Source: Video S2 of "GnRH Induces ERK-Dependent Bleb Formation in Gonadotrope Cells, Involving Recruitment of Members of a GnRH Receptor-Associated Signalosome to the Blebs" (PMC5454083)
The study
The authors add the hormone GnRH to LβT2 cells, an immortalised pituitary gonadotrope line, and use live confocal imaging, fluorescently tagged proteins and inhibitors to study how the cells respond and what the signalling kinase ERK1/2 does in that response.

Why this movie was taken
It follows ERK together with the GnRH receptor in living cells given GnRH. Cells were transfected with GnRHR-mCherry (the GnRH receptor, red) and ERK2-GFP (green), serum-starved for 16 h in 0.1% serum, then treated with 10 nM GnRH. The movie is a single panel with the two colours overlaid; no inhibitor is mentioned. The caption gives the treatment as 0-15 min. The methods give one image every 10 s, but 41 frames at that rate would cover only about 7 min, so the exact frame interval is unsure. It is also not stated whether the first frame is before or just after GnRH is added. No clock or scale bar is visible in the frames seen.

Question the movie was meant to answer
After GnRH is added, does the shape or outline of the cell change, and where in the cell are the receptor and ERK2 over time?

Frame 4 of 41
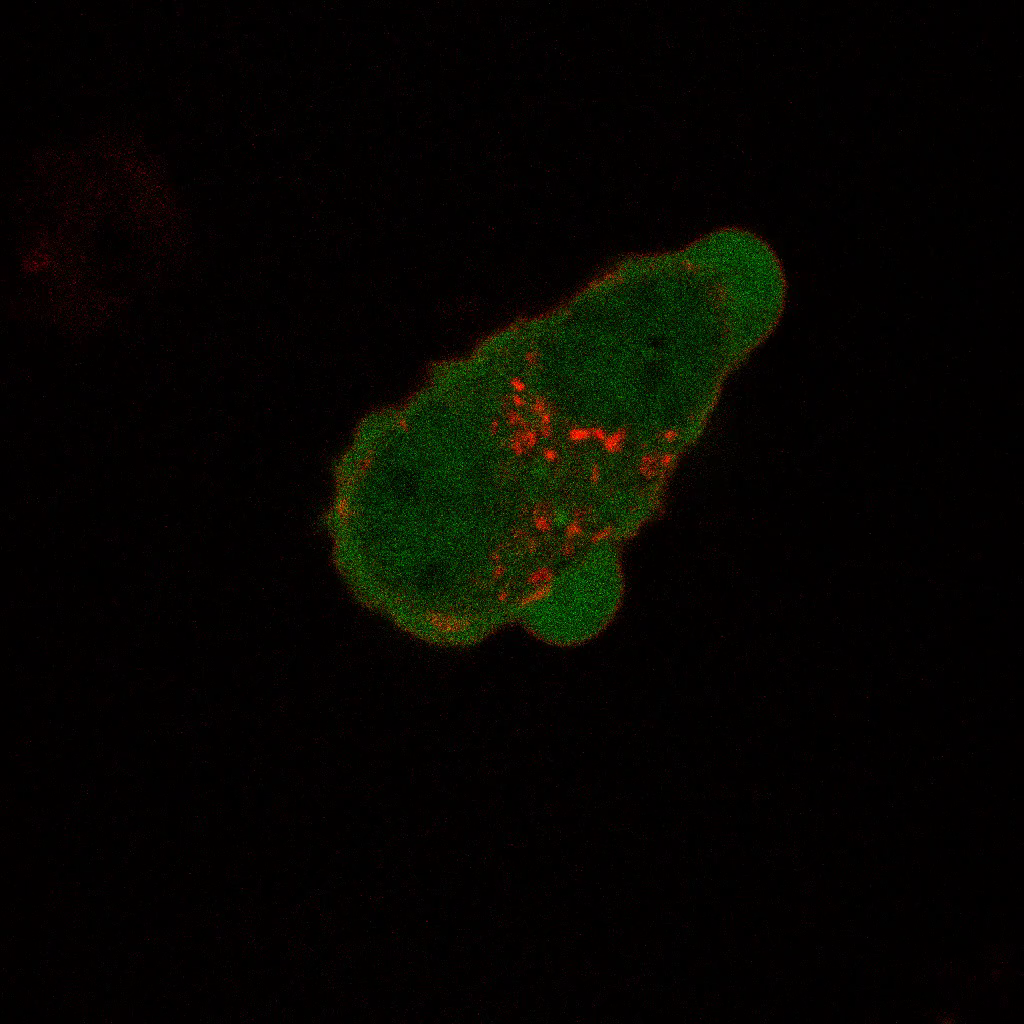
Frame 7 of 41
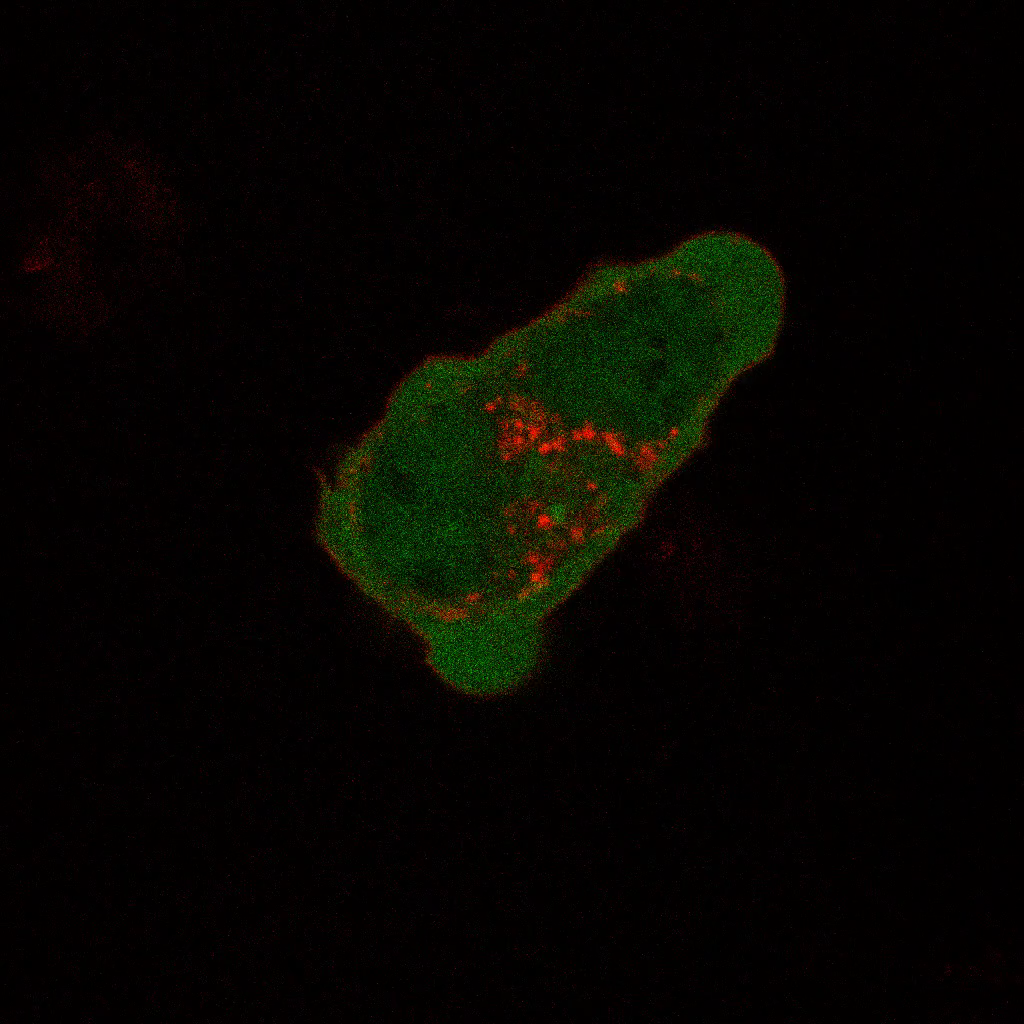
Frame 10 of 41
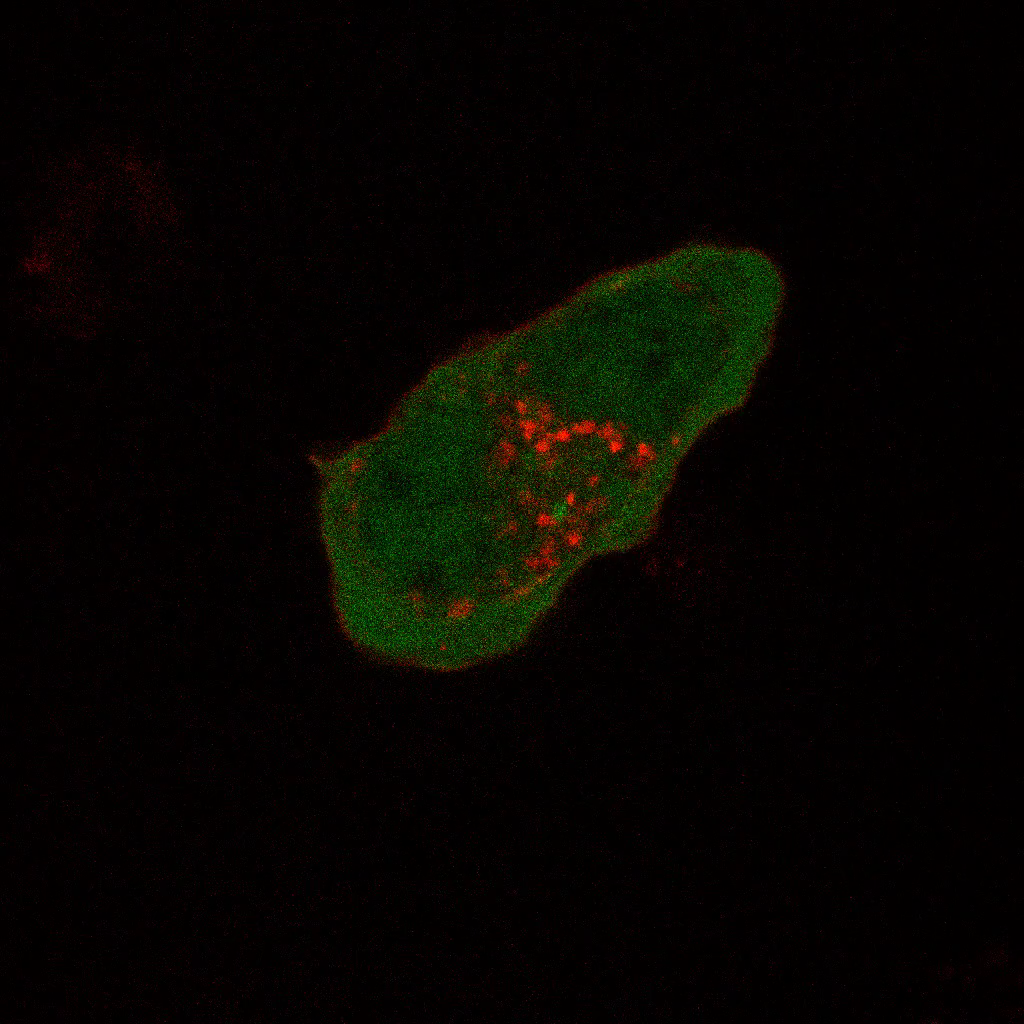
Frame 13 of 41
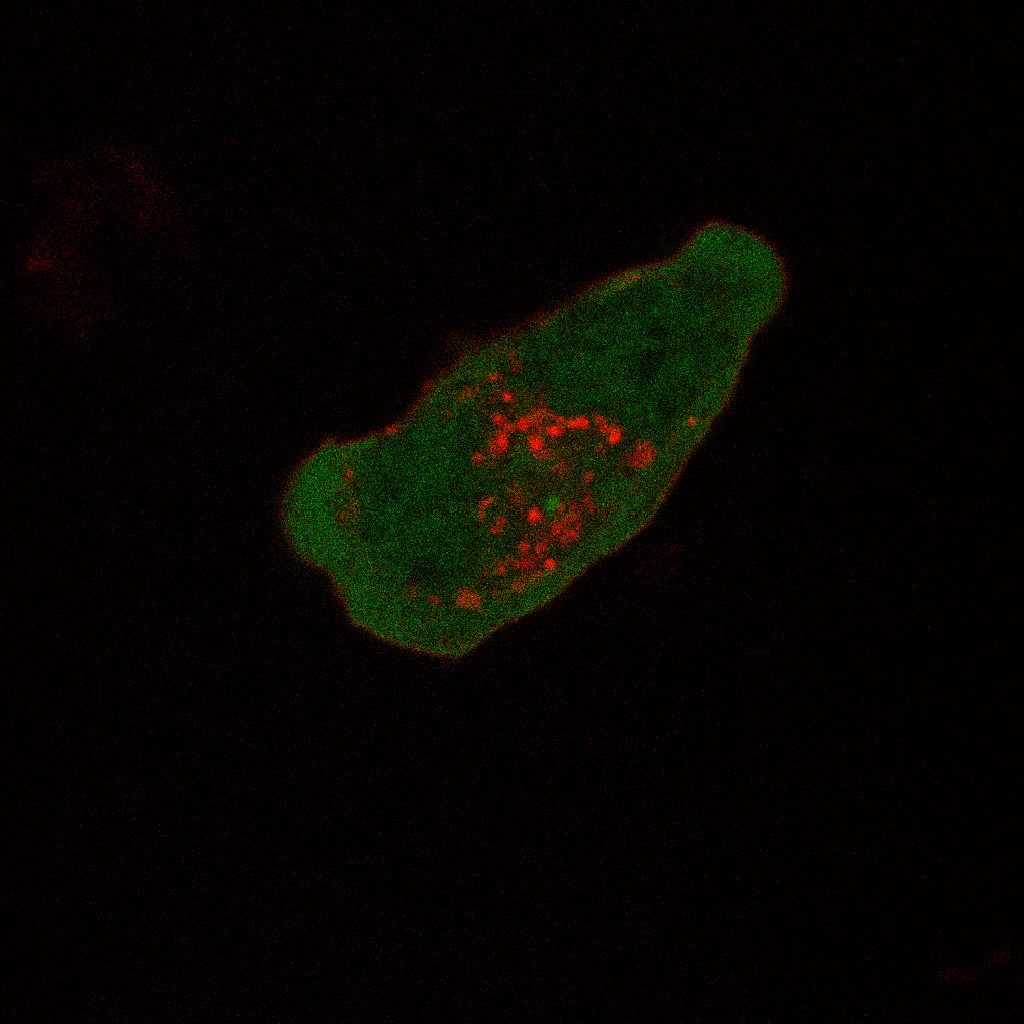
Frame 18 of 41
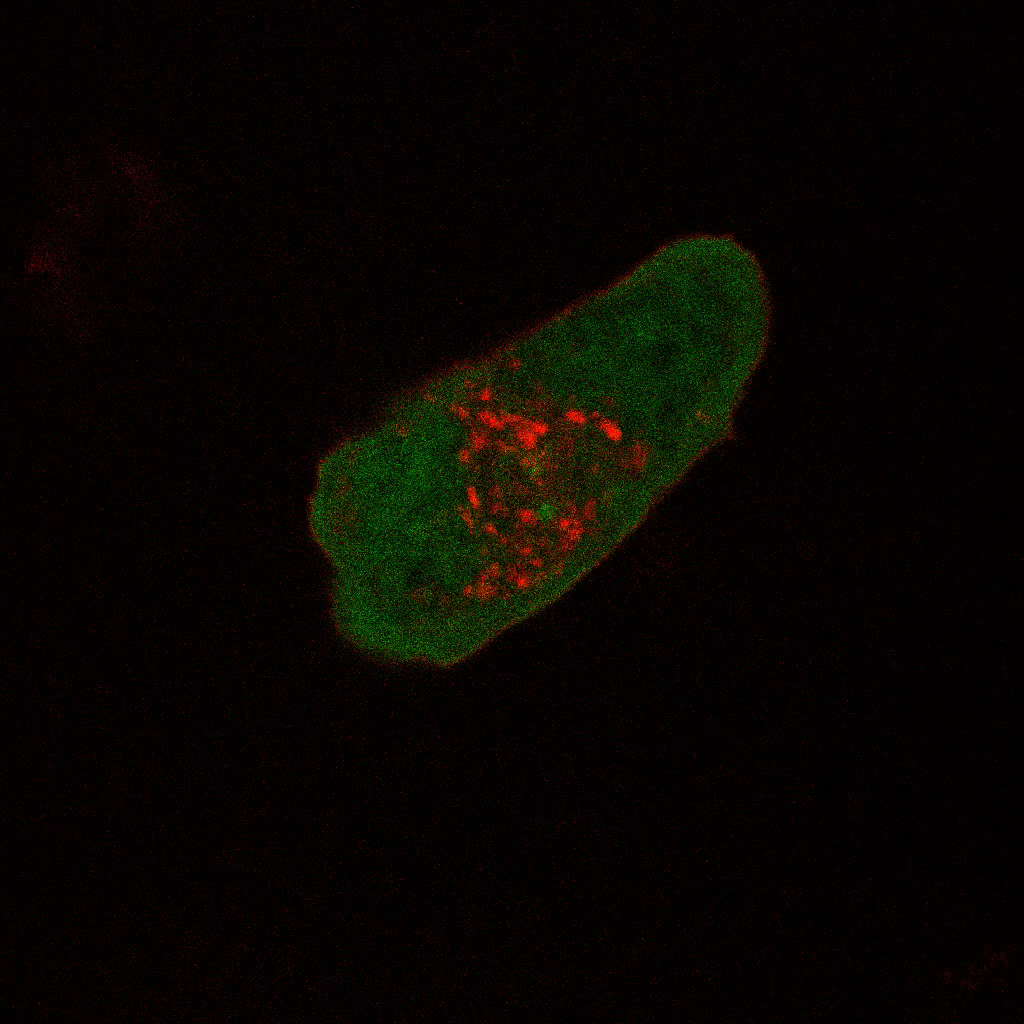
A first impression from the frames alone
Blebbing travels round the cell, then appears to reverse its sense of circulation. Seen: in frames 3-13 the main bleb site passes from the first bleb's flank (3-6), round the far pole (7-11), to that pole's corner on the opposite flank (12-15). From about frame 17 the sequence runs the other way: far-pole rim (17), far-pole dome (24-27), first bleb's flank (30-31), that flank nearer the clearer nucleus (33), the pole by the clearer nucleus (35-37), then the opposite flank (38-41). The notes describe the local steps but do not join them into an almost complete circuit with a reversal near frames 13-17. Known: circulating blebs ('circus movements') occur in other cells when cortex heals behind and membrane peels ahead. Inference: the reversal and the quiet spell may be linked, as if healed cortex blocks one direction until a new weak site starts a wave the other way. Separate blebs at the clearer-nucleus pole in frames 4-23 do not fit a single wave, and chance ordering is possible in one cell.

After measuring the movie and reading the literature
Blebs sweep round one cell, perhaps reversing
In one hormone-treated pituitary cell, a bulge of membrane swept round about three quarters of the cell edge in one direction, after a short run of earlier bulges that stepped the opposite way and may be no more than chance.

A bleb forms where the plasma membrane peels off the actin cortex and ends when cortex re-forms beneath it. If peeling continues at one flank and healing follows at the other, the bulge travels. The first reader proposed that this happens in a GnRH-treated gonadotrope and that the direction reverses.

The counter-evidence first. This is one cell in one optical plane. When nearby expansions are merged tightly, the two-direction order beats shuffled order at 4 of 4 settings; merged loosely, at 0 of 8, and neither leg stands alone. Blebs also form at the opposite pole during the first leg. So an ordered circuit of separate blebs is not robustly shown.

What does hold is local direction in the second half. In frames 24-41, 9 of 10 moving patches of new edge lie counter-clockwise of the patch before them, and the edge-velocity correlation peak advances steadily. This wave starts at the lower left, passes the lower flank, right end and upper flank, and covers about three quarters of the outline. Fig. 3A shows the same cell to 15 min, past the movie's end near 10 min; by eye, 5 of 5 later steps of the dominant bleb are counter-clockwise and bring it past its starting corner. A full turn takes about 5-7 min.

The first leg is weaker. Three clockwise steps in frames 3-13 cover about a quarter of the outline, with one small counter-clockwise step. Blebbing then drops to less than half its earlier rate. 'One short run ended and a wave later started the other way' describes this better than a wave that turned round; I put a true reversal at about 40%.

Mechanism is inferred. No cortex marker is present here. Actin-YFP stills of one other cell show a bleb spreading sideways with actin on its trailing flank, which fits peel-and-heal; the authors present it as retraction. That healed cortex blocked the first direction is untested. The f31 bleb is out of focus, so part of the path may lie outside the section.

The authors display this cell but, in the text read, do not mention travel or direction. Video S1 shows no circulation but is too coarse to exclude it. Circulating blebs are known in embryonic cells from memory only; my searches found no open account. I rate this a new case of a known kind, in one cell. It needs fast 3D imaging of many cells with membrane and F-actin markers, scoring direction before and after each pause.

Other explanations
1. Independent blebs in chance order. First leg: about 45%; only three clockwise steps, p=0.05-0.11 at tight merging and 0.07-0.44 at loose merging. Second wave: about 15%; against it are 9 of 10 patch steps and the five later stills, but loose merging gives p=0.16-0.29.
2. Blebs rising above or below the section. For: f31 bleb blurred, nuclei fade from about f17. Against: steady advance and overlapping domes. It may hide part of the path; about 10% as main cause. Needs 3D data.
3. Favoured start sites at corners and poles. For: 193-227 and 20-50 deg are reused. Against: the second wave also crosses both flanks (300, 78-138 deg). Probably explains where waves start, not the direction.
4. Whole-cell rotation. Against: core axis -49 to -54 deg through f37; -38 deg at f41, when a large bleb distorts the mask. Under 3%.
5. Splice or display artefact. Against: checks. Under 2%.

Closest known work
Nearest opened: PMC5454083, the source. Same cell and same blebbing; what is left as new is only the direction analysis of that cell.
Nearest review opened (keyword search): PMC9337749, which says how receptor activation sets bleb sites around the perimeter is not fully understood; no passage on circulating blebs found.
Also opened by keyword, nothing relevant: PMC3989058, PMC3863412, Xenopus germ cells, PMC5595155, gonadotrope plasticity.
Abstract only: PMC5532237 (cell geometry predicts Dictyostelium bleb sites), PMC5762918 (travelling cortical waves in immune cells, not blebs).
From memory, untested: 'circus movements' of amphibian and fish embryonic cells, a bleb travelling round the margin. Those older papers were not found, so whether reversal is already described is unknown.

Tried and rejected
My first test (merged blebs, p=0.037 for two directions, 0.003 for leg 2, 0.10 for leg 1) was repeated over 12 settings: it holds at 4 of 4 tight-merging settings and 0 of 8 loose ones, so I no longer use it as proof. The unmerged test (no better shuffle in 1,000) counts one bleb several times. One direction for the whole movie: p=0.19 merged, though p<=0.002 unmerged. Leg windows were chosen after looking: leg 1 to f17 gives p=0.25, leg 2 from f17 gives 0.06. Video S1: no steady drift. Late edge sharpness not measured. Literature searches for reversal: nothing relevant.

